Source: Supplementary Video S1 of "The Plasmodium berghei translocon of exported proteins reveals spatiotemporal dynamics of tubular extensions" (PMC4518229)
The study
The authors tag components of PTEX, a proposed protein export complex of the rodent malaria parasite P. berghei, with fluorescent proteins at their own gene loci, and image them live across the life cycle. In the red blood cell the parasite lives inside a membrane-bound parasitophorous vacuole.

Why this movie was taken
It accompanies the first live description of HSP101, a PTEX chaperone, in blood stages. It shows an infected erythrocyte of the hsp101-mCherry line, with no treatment stated. One greyscale panel, presumably the mCherry channel (bright = HSP101-mCherry); the channel is not labelled. The opening title card calls the filmed structure a "vacuolar tubule". Live blood-stage imaging in the paper was by widefield epifluorescence, minutes after blood sampling. The parasite stage is not stated for this movie. Playback is 4x real time; no clock, frame interval or scale bar is given.

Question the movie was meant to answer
Where is the HSP101-mCherry signal in a living infected erythrocyte, and does its position or shape change over time, and if so how?

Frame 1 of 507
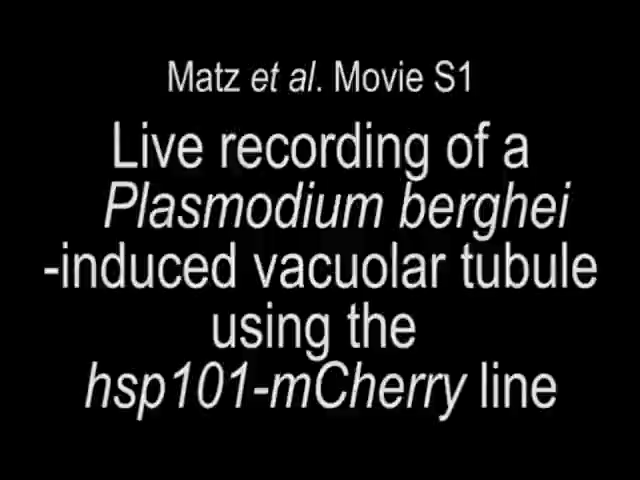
The system is a mouse red blood cell occupied by a *P. berghei* parasite, which lives inside a parasitophorous vacuole whose membrane separates it from the host cytosol. The host cell has no nucleus. Mature erythrocytes also lack organelles and ribosomes, although *P. berghei* prefers reticulocytes (PMC8311856), which lose theirs only gradually (PMC4456406). Such a cell offers little secretory machinery to hijack, so the parasite must remodel it by exporting its own proteins. These are secreted into the vacuole and must then cross the vacuolar membrane. PTEX is the proposed gateway: from other work, EXP2 is thought to form the membrane pore, PTEX150 to act as a structural link, and HSP101, a AAA+ ClpB-like ATPase, to unfold cargo and drive it through (PMC8693896).

Because mCherry is fused to HSP101 at its own locus, the signal should report where the native chaperone resides. A signal confined to the parasite's rim would place it at the vacuole, whereas extensions into the erythrocyte would suggest that vacuolar membrane or lumen reaches out into the host cell. The movie can test whether such extensions are stable or mobile, though HSP101 position alone cannot show export.

No cell is visible yet: this frame is a title card, which names a parasite-induced "vacuolar tubule". That is the authors' interpretation, and the state of the parasite and its vacuole remains unknown until the recording begins.

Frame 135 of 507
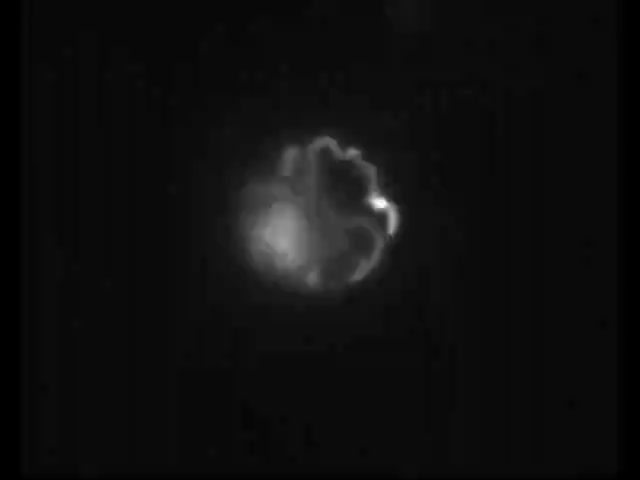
The infected erythrocyte now comes into view, and HSP101-mCherry is not confined to a simple ring around the parasite. A broad, diffuse glow on one side is probably the parasite and its vacuole lying partly out of focus; some of it could be HSP101 still inside the parasite, since *P. falciparum* keeps a pool in its endoplasmic reticulum (PMC8896661). From near it, thin, wavy strands of HSP101 loop around the opposite side, enclosing darker areas that are probably host cytosol. The upper strand's end nearest the parasite continues as a faint line down the edge of the glow, a possible root in the vacuole. This fits vacuolar membrane drawn out into tubules carrying the chaperone in their lumen or on their inner face, still separated from the erythrocyte cytoplasm.

HSP101 is uneven along the strands: one spot and the short segment beside it far outshine the rest, the spot being roughly three times as bright as the upper strand. The chaperone could be concentrated there, or the tubule could be wider, folded or passing vertically through the focal plane. The curved course suggests that the host membrane confines the tubules, but the erythrocyte's outline is not visible, so a large parasite's own lobed vacuolar rim remains possible. With only the title card before it, this view cannot yet show movement.

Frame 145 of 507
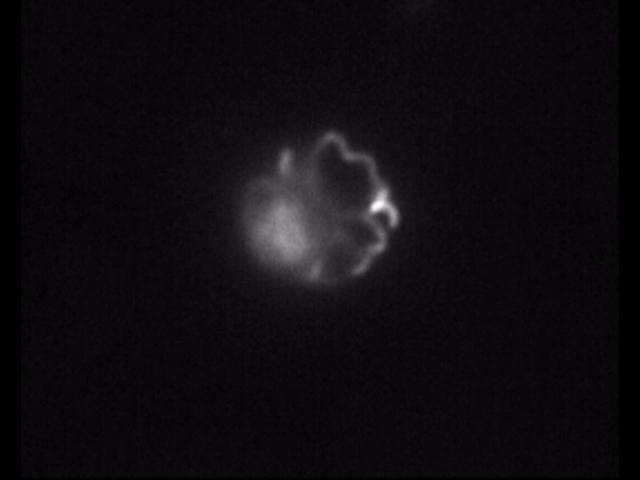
The HSP101-bearing strands are flexible and move within the infected erythrocyte, while the parasite's broad glow barely shifts. Because the parasite stays put, whole-cell drift or rotation cannot easily explain the change. The lower strand buckles from a smooth arc into a sharply kinked line, and its inner end now meets or overlaps the brightest HSP101 spot. That spot and its hooked segment change shape but stay in the same neighbourhood, so the chaperone-rich region is bending in place rather than travelling along the tubule.

Playback speed suggests this took only a second or two, though the frame rate is not given. That favours bending of existing membrane over growth. The mature erythrocyte lacks microtubule tracks, so thermal undulation and flicker of the host membrane are probable drivers. The apparent contact could be a junction or two tubules crossing at different depths. Such independent bending makes a large parasite's lobed rim less likely, without excluding it.

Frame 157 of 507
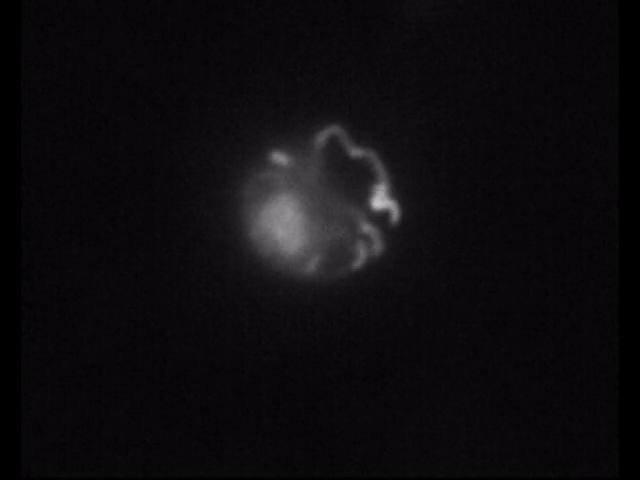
The tubules keep bending back and forth without visibly growing, as expected of slack, flexible membrane jostled by thermal motion. The upper strand loses its kink, runs smooth, then buckles again, while the lower one straightens and folds into a tight hairpin. The parasite's glow hardly moves, and both strands keep roughly their places in the host cell, so they are probably tethered at one or more points.

The apparent contact noted earlier was probably a transient overlap: the lower strand separates from the HSP101-rich segment, whose hooked end now looks like a free tip, though it could continue out of focus. That segment goes from a compact spot with a tail to an open zigzag, then bunches up again. Folding therefore explains part of its brightness, but it outshines the other strands even when opened, suggesting more HSP101 or a wider tubule there.

Beside the parasite, a short HSP101-positive element swings through roughly a right angle, perhaps a small vesicle or an in-focus stretch of another tubule.

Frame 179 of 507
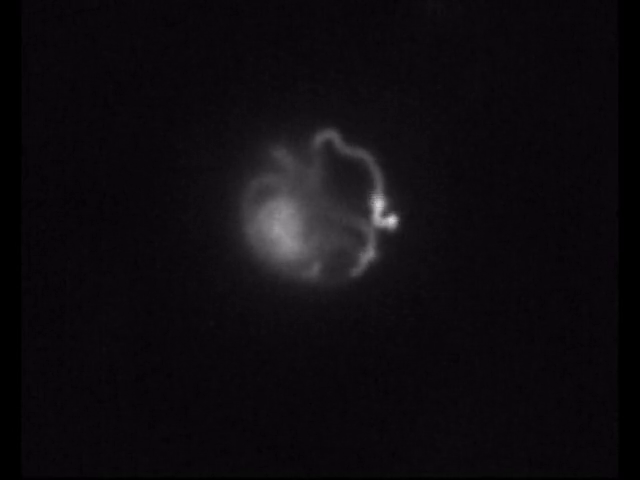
The HSP101-positive tubules keep flexing without net growth, and the lower one now shows a possible link to the parasite. It opens from its hairpin, briefly refolds, then straightens along the cell's edge until it lines up with the chaperone-rich segment. A faint strand runs from its inner end toward the parasite's glow, so this tubule may be rooted in the vacuole and merely pass the bright segment again. The renewed contact after separation fits crossing better than fusion, but a junction remains possible.

The bright segment's hook swings outward into a short, knob-ended spur. This freedom supports a free tip, while its persistent brightness supports a local HSP101 reservoir or wider membrane. The upper tubule smooths, then buckles again, consistent with slack membrane held at its ends.

The short element beside the parasite fades and blurs, probably leaving the focal plane, while a faint arc near the parasite becomes clearer: either vacuolar rim or another tubule. Its fading therefore need not mean HSP101 loss.

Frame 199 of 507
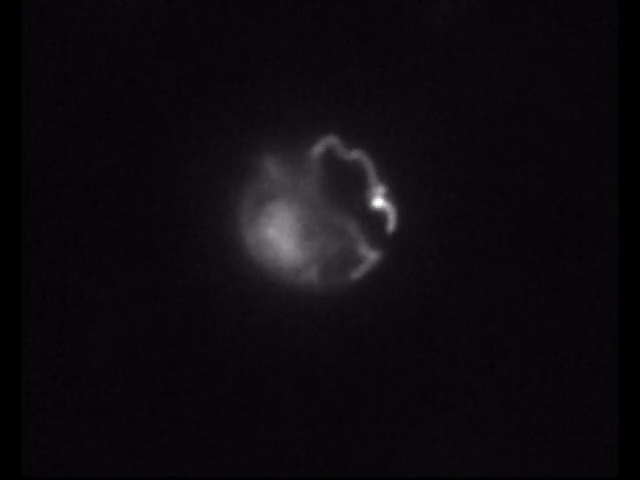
The HSP101-rich segment unfolds, showing that folding accounts for part of its brightness. Its knobbed spur curls into a C, then swings into a curved tail along the presumed edge of the host cell. The tail is dimmer than the former knob but still brighter than the lower tubule, and a compact spot persists at its base, so a local HSP101 pool or wider membrane remains likely. The upper tubule runs directly into this spot, so the segment is probably its far end; I would now drop the idea that this tubule must be held at both ends.

The lower tubule separates early and stays apart as a V, one arm fading toward the parasite. This further favours crossing over a junction, with the vacuole its possible root. A brief bright point on the upper tubule gives way to a kink, probably membrane bending through the focal plane rather than moving cargo. The element beside the parasite fades, then returns thinner, supporting focus change over HSP101 loss.

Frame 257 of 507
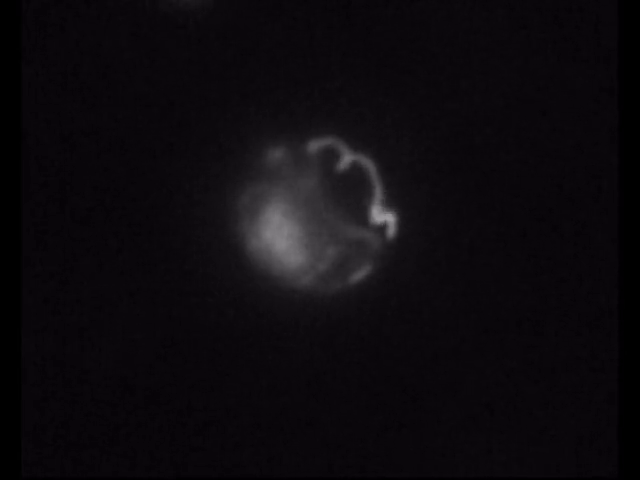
The brightest HSP101 spot now opens out, so much of its intensity came from membrane folded tightly or running along the viewing axis. It stays compact until late in the interval, then the segment spreads into a zigzag with no dominant point. My earlier case for a fixed chaperone pool at that spot is therefore weaker, although the whole segment still outshines the upper tubule and may be wider or richer in HSP101.

The lower tubule supports this reading: its V collapses into a short bright clump that seems cut off from the strand along the cell edge, then reopens as a continuous curve before fading in part. Such quick reversal favours bending through focus over fission and refusion.

The upper tubule repeatedly forms a short inward spur near mid-length, either a sharp fold at a flexible site or a small side branch. Overall reach changes little, so flexing without net growth continues.

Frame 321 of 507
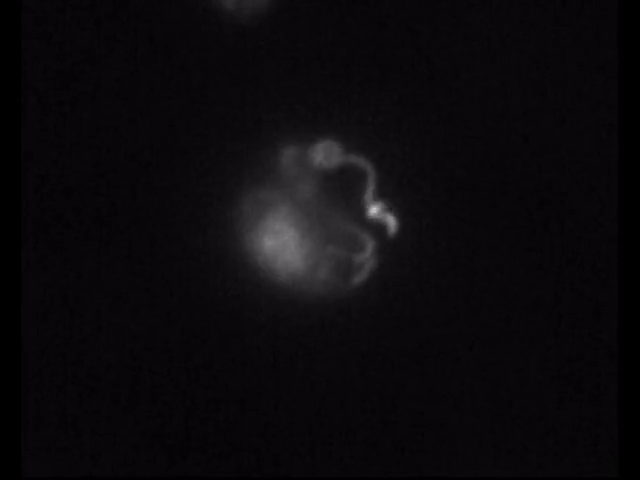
The upper tubule coils up at its parasite-facing end, so this end is also mobile and not held straight by a fixed attachment. Its inward spur first opens into a continuous bend, making a sharp fold more likely than a side branch; the end then curls into a loop, bunches up and finishes as a rounded, dim body. Because the visible span shortens as the loop forms, coiled membrane moving out of focus is the likeliest cause, though swelling into a vesicle cannot be excluded. A faint, blurred band of HSP101 lies between this end and the parasite's glow, in line with the faint strand seen there at the start. The tubule may therefore reach the vacuole out of focus, although an out-of-focus vacuolar rim could look the same and detachment is not excluded.

The bright HSP101 spot re-forms early and persists at the base of the wagging tail. This restores some weight to a local pool or wider membrane there, which I had played down, though a recurring fold would look similar.

The lower tubule breaks into two visible pieces, then reappears as a hairpin, again fitting bending through focus.

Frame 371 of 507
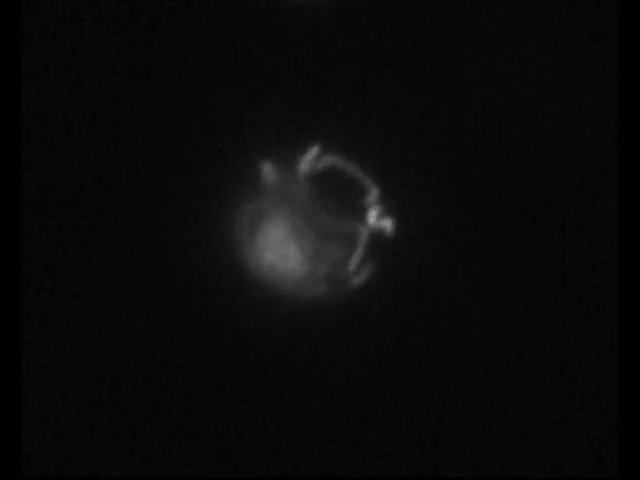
The rounded body at the parasite-facing end of the upper tubule proves to be folded membrane rather than a swollen vesicle. It resolves into a small loop, tightens into a clump, opens late into an arch with two bright points, then doubles back as a short hairpin. The vesicle alternative I left open is now unlikely, and such reversible folding again fits slack membrane driven by thermal motion.

As the loop tightens and then opens, the faint strand beneath this end shows more clearly, running down to the parasite's glow. This is the more direct candidate for a root in the vacuole, though the rim of a blurred vacuolar lobe could look alike. When the arch opens, its end also nearly meets the hooked HSP101-positive element beside the parasite, whose other limb fades toward the vacuole. The two may be one tubule dipping out of focus, but a gap remains and widens again.

The HSP101-rich segment keeps flexing, briefly splitting into two spots, yet always outshines its tubule, favouring a local pool or wider membrane. The lower tubule finally straightens to meet it, leaving a separate-looking piece at the cell edge; given earlier separations, this is probably another crossing.

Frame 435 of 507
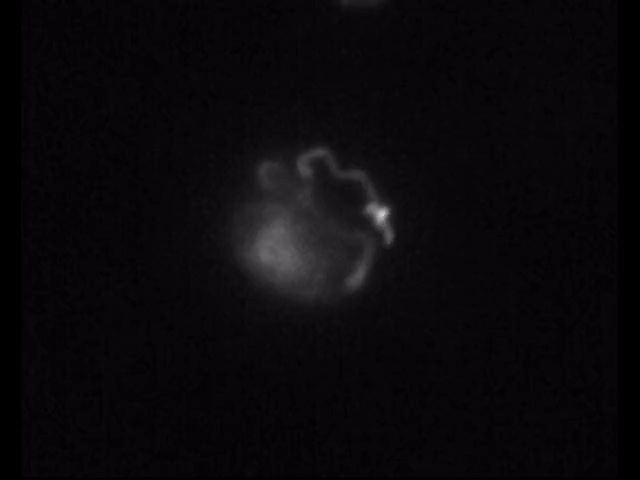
The lower tubule stays lined up with the HSP101-rich segment for several images, then swings free again, showing that the alignment was not a stable junction; overlap at different depths is likeliest, though brief adhesion is possible. It curls into an S, relaxes into an arc, doubles back into a narrow loop and reopens, while a faint strand repeatedly leads from its inner end toward the parasite. That strengthens the case for a root in the vacuole, although the strand also borders the parasite's diffuse glow and could be out-of-focus vacuolar rim. The separate-looking piece at the cell edge joins this tubule early on, so it is probably its folded-back limb, and the later loop shows that the tubule can fold this way.

The element beside the parasite goes from rod to compact spot to dim hook, as expected of a short flexible tubule moving through focus rather than a round vesicle. The upper tubule's end opens, briefly forms an outward knob, then hooks again. A faint strand still runs from beneath it toward the parasite, so a link to the vacuole is plausible though not resolved.

The HSP101-rich segment spreads out and re-compacts in the same place, so both recurrent folding and a local pool or wider membrane remain plausible.

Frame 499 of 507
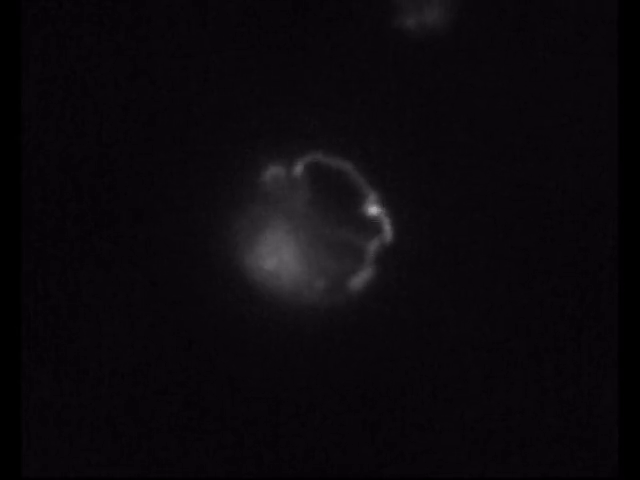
The HSP101-bearing tubules remain, near the close of the recording, much as they began: flexible, long-lived and without net growth. The upper tubule loses its S-bend, arches, buckles again and is once more a smooth curve. While it arches, a faint strand is clearest between its parasite-facing end and the parasite's glow, making a root in the vacuole more plausible. Midway this end also lines up with the short element beside the parasite into an almost continuous arc, then a small gap returns. This second near-meeting keeps open that the two are one tubule dipping out of focus, but two neighbours remain possible.

The lower tubule bends to and fro, and its faint inner strand changes angle with it, as a connected tubule would and a fixed vacuolar rim would not, so a vacuolar root remains likely. It then straightens, doubles into two parallel limbs and touches the tip of the HSP101-rich segment. Their clear separation just before argues against a permanent junction, though a transient adhesion cannot be excluded.

The HSP101-rich spot persists even with its tail extended, supporting a local pool or wider membrane. Its lower brightness need not mean HSP101 loss: the parasite's glow and the upper tubule have also dimmed steadily since the start, probably from bleaching. Bending shows mobile membrane, not export.

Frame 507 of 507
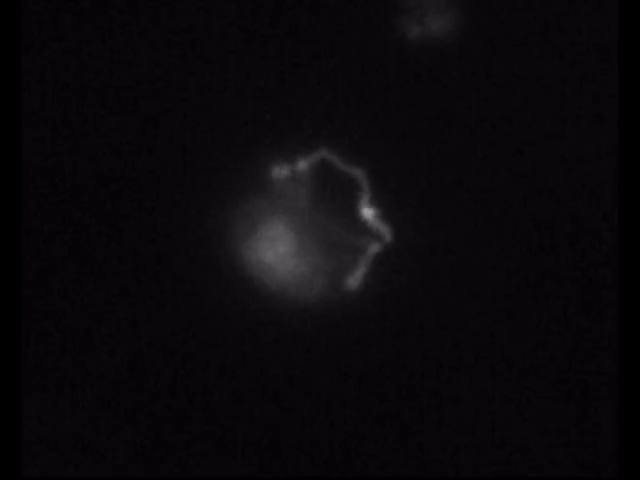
The HSP101-positive tubules are still bending as the recording stops. The upper tubule's smooth curve buckles into angular bends within a few camera images, too fast for growth and consistent with thermally driven slack membrane. Meanwhile the short element beside the parasite flattens from a hook into a rod and lines up with the upper tubule's end, leaving only a narrow dim gap. This third near-meeting favours one tubule dipping out of focus, though two adjacent pieces are not excluded, and the faint strand below the upper tubule's end remains another possible link to the vacuole.

The lower tubule parts from the tip of the HSP101-rich tail, straightens and comes close again, which argues against a stable junction. A very faint strand still points from it toward the parasite, keeping a vacuolar root plausible.

The bright spot persists throughout. HSP101 therefore occupies long-lived, mobile extensions, probably of the vacuole, as well as the parasite's surroundings; whether they export protein is untested here.

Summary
A *P. berghei* parasite inside a red blood cell lives in a vacuole and must pass exported proteins across the vacuolar membrane. HSP101 is the ATPase proposed to drive that step through PTEX. After the title card, HSP101-mCherry appears as a diffuse glow, probably the parasite and its vacuole out of focus, plus thin strands reaching through the host cell (frame 135). These are probably tubules of vacuolar membrane carrying HSP101.

The whole cell drifts slowly by about a tenth of its width, but the tubules flex far faster, changing shape from one camera image to the next. The lower tubule kinks, folds into hairpins and reopens (145–199, again about 415–424). The HSP101-rich segment unfolds into a tail (199) or zigzag (257) and re-compacts. The upper tubule's parasite-facing end coils and uncoils (about 257–371), and nearly lines up with the short element beside the parasite (about 362, 478–481 and 507). Faint strands run from both tubules toward the parasite. No net growth or lasting fission is evident. Rapid, reversible bending suggests slack membrane moved by thermal forces and host-membrane flicker, though the driver was not tested. Real durations are uncertain because no clock is shown; each camera image is repeated about three times, giving about 120 images in all, which at 4x playback would span roughly a minute.

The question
HSP101-mCherry lies around or within the parasite and along thin extensions into the host cell, with one persistently brighter segment (frames 157, 257, 371, 507). The extensions keep their general positions but change shape continually: compare the separated tubules in 157, the inward fold in 257, the folded end and straight lower tubule in 371, and the angular upper tubule in 507.

The movie answers clearly that the signal is tubular and mobile. It answers location only partly: there is no membrane marker, erythrocyte outline or depth information, so vacuolar continuity is inferred, lumen cannot be distinguished from membrane, and part of the glow could be HSP101 inside the parasite, as in the endoplasmic reticulum of *P. falciparum* (PMC8896661). It is one cell, and export is not tested.

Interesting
1. The segment at the upper tubule's far end stays brighter than its neighbours, its peak about two to five times the upper tubule's signal, even when extended, while glow and tubule fade together, probably by bleaching. It could be an HSP101 pool, a wider tubule or a recurrent fold. I am confident of the brightness, not its cause. Imaging HSP101 with a membrane marker and EXP2 in fast 3D, plus electron microscopy, would separate these.

2. A faint strand runs from the upper tubule's parasite-facing end to the parasite's glow (frames 135, 368, 443–465), and another from the lower tubule moves with it (446, 462). Both tubules may therefore be rooted in the vacuole; the short element that repeatedly aligns with the upper one may belong to the same network. Confidence is moderate, since an out-of-focus vacuolar rim could mimic a strand. The same paper's companion movies agree: after bleaching, vacuole-targeted mCherry partly returns to such loops in another line, and a 3D reconstruction shows an HSP101-positive tubule arising at the parasite's surface. Bleaching HSP101-mCherry itself in one tubule would test continuity here.

3. The lower tubule repeatedly meets and leaves the HSP101-rich segment. Crossing at different depths is likeliest, but brief adhesion is possible; I am fairly confident there is no permanent junction. Fast volumetric imaging would test contact. Temperature changes, ATP depletion and actin inhibitors, tracked with host-membrane flicker, could separate passive from active bending.

